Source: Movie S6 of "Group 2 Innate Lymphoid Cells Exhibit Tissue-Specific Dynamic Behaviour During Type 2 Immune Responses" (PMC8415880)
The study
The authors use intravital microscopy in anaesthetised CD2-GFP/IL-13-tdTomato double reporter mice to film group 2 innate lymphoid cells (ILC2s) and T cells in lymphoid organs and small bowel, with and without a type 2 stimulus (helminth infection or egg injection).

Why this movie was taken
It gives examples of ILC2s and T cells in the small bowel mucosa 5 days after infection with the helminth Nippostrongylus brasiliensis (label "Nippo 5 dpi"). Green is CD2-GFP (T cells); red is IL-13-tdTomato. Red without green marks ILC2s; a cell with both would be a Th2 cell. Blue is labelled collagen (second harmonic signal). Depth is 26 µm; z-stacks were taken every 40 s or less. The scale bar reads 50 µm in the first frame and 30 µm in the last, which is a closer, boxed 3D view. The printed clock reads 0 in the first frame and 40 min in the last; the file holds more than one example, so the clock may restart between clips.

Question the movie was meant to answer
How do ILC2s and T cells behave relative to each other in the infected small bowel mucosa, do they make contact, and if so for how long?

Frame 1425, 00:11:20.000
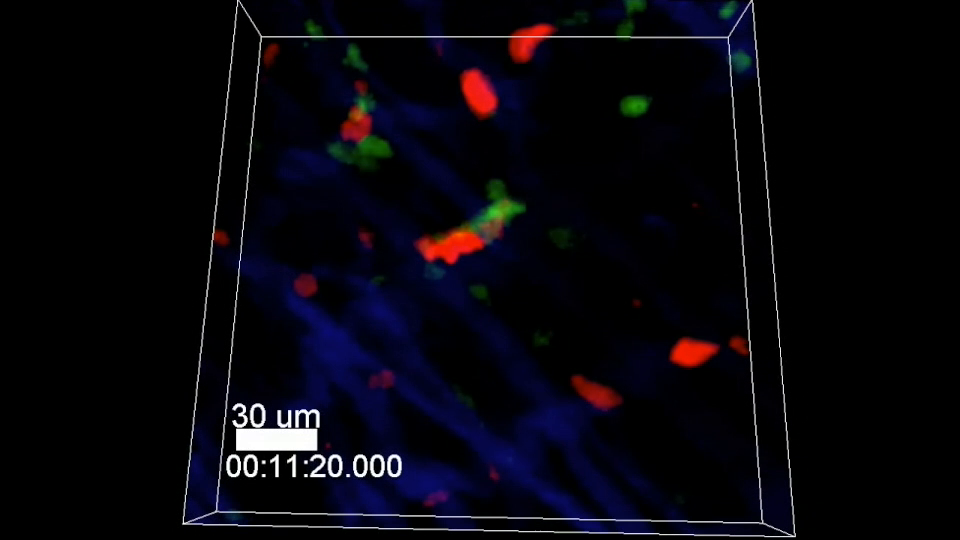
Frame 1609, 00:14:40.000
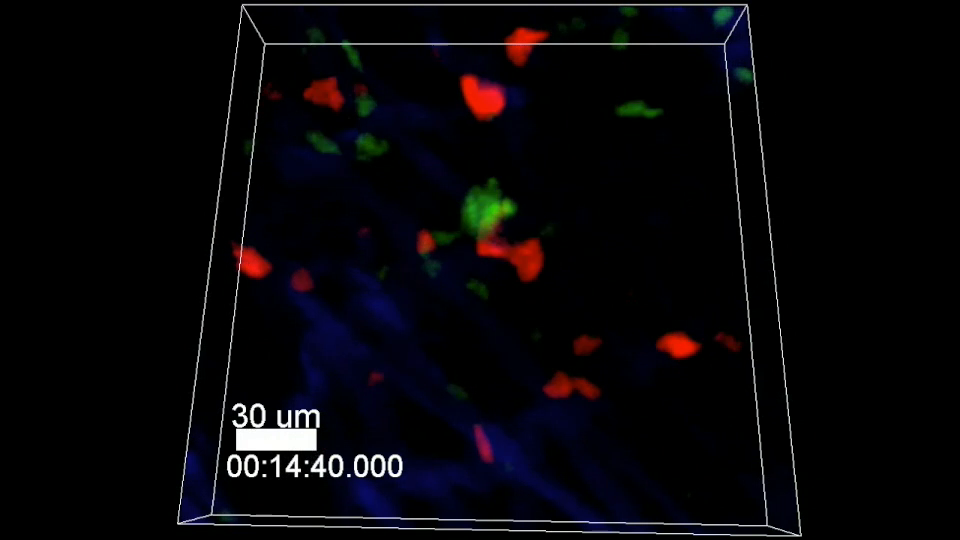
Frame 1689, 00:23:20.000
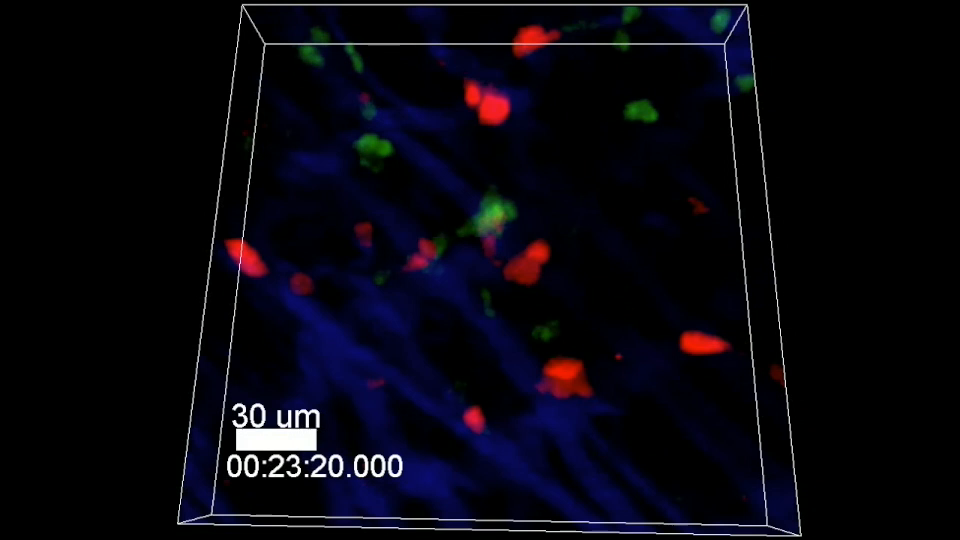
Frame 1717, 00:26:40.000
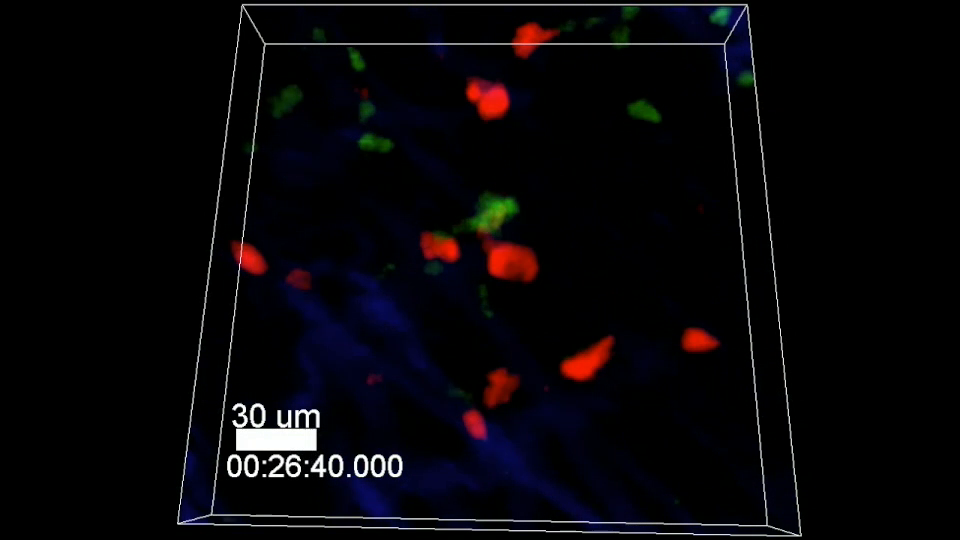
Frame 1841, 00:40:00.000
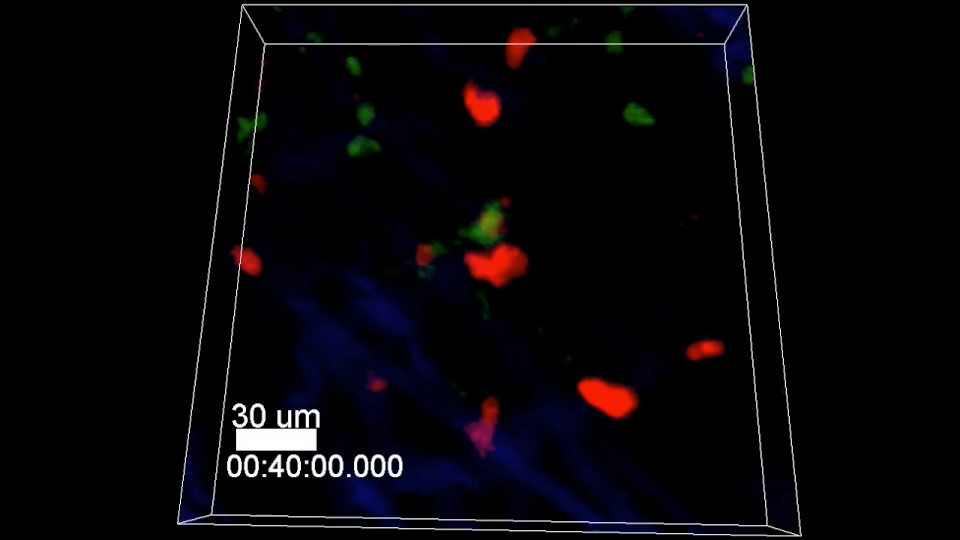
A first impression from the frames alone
An ILC2 leaves by a narrow arm, faint IL-13 signal stays at the T cells, and the ILC2 later rejoins that signal. Seen: the crawling ILC2 still reaches the T cells through a thin arm at 14:40 and is separated by a gap at 18:40. Faint IL-13-reporter signal stays on or under the CD2-GFP mass, lengthens toward the ILC2 by 23:20, and the ILC2 is joined to it at 24:00 to 26:40. Established: lymphocytes can leave membrane tethers or transfer membrane fragments after contact. Inference: the contact may leave a thin tether or deposited cytoplasm that keeps the partners linked after the bodies part and guides the return. Contact time measured from cell bodies would then be an underestimate. A separate dim IL-13-positive cell in the gap is the main alternative, and similar dim signal was already in the mass at 4:00.

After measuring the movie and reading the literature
Leftover red signal is probably another cell
In the one event filmed, the faint red signal that seems to be left on T cells after an immune cell crawls away was there before that cell touched them, so it is more likely another, dimmer cell than a tether or deposited material.

What cannot be tested comes first: there is no nuclear marker and no raw z-stack, so I cannot prove that the dim red object is one nucleated cell. Everything below is one event.

The first reader saw the sequence correctly. A bright ILC2 touches a cluster of CD2-GFP T cells at 11:20-12:00, passes with a trailing arm, and is apart by 18:40-19:20, with a gap of about 5 to 11 µm. From 19:20 to 22:40 the brightest path across the gap is at background in 6 of 6 intervals, by a test that detects the thin arm visible at 2:40; 18:40 is marginal. A red sliver appears at 22:00, reaches the ILC2 as an arm at 23:20, and the two are joined at 24:00.

The proposed explanation, a tether or cytoplasm left by the ILC2, is not supported. Dim red was there in 17 of 17 time points before contact, over a cell-sized area. At 2:40 a red-only arm 15.6 µm long already lies on the other side of the cluster, and it has merged by 4:00. Relative to the green of the same mass, red was 0.190 at 0-2 min, 0.279 at 4-10 min and 0.165 after separation, so there is no gain. The last value overlaps the first, so I do not claim a loss. Red then reaches 0.362 at 22:40-23:20, starting while the gap is still at background.

The best reading is one or more dimmer IL-13+ cells already at the cluster. The arms carry little GFP in 6 of 7 frames, which argues against a Th2 cell. Several results limit this. Both main arms first appear as detached pieces, so they may be newly arriving cells or depth changes. One arm frame contains green. Red/green drops toward bleed level at 14:40-18:40, and red is weak at 33-39 min. Field green falls and red is clipped, so intensities are only approximate.

The paper shows this pair in Fig 5H. Enlarged, dim red is visible in the T cell mass, but only the bright cell is labelled, and the series ends before the gap and return. Fig S4 shows other pairs. The nearest opened outside paper found cytosolic fluorescent proteins not transferred by trogocytosis in vitro; that this reporter is cytosolic is assumed. Sampled frames of three other movies show no comparable event.

What remains is a caution: a contact scored on one bright cell may overlook a dim partner already present. Whether the arm guided the return is untested.

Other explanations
1. Tether or cytoplasm left by the bright ILC2: about 5%. For: trailing arm at 14:40-16:00, re-contact, marginal link at 18:40, and at 22:40 the red exceeds its earlier level. Against: red predates contact, no gain at 18:40-21:20, strand at background 19:20-22:40. A strand below resolution or below the display floor is not excluded. PMC2806835 found no transfer of cytosolic fluorescent proteins in vitro; that this tdTomato is cytosolic is my assumption.
2. CD2+ IL-13+ Th2 cell: about 4%. For: red overlaps green in projection. Against: arms nearly GFP-free in 6/7 frames; the authors report only ILC2s at 5 dpi.
3. Autofluorescence or bleed-through: about 4%. Against: red/green in the mass is 0.42-0.57 up to 12:40 against 0.18-0.28 in control T cells, and arms are red only. For: it falls to 0.30-0.37 at 14:40-18:40, nearer bleed level.
4. Depth or display changes alone: about 2%; they probably add to the intensity swings.

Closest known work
PMC8415880 (opened; source, nearest): the same event as an ILC2-T cell contact. New here: dim red present before contact, and the later re-contact, in one event.
PMC2806835 (opened, passages): T and B cells take up membrane-anchored but not cytosolic fluorescent proteins; in vitro, not ILC2s.
PMC8151334, PMC8231098 (abstracts only): trogocytosis reviews. PMC11011538 (abstract only): nanotubes between B-lymphoma cells.
Searches 22-24, 27-29, 33, 34 showed no ILC2 tether report; they match only titles and abstracts of open papers.

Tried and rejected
Gap from the green mass depends on the mask. Nearest distance in a check is set by the halo (1.4 µm) and was not used. The first intensity controls failed (empty box, moving cell); they were replaced by green in the same mass and by field totals. Field red 90th percentile stays at 240-243, so it is saturated or clipped and cannot measure bleaching; field green falls from 185,000 to 72,000, so bleaching, display or depth changes are real. I dropped the earlier claim that red clearly halves after contact. Arms at 36:40-40:00 lie next to the bright cell and were not counted. Lateral drift is at most about 5 px.

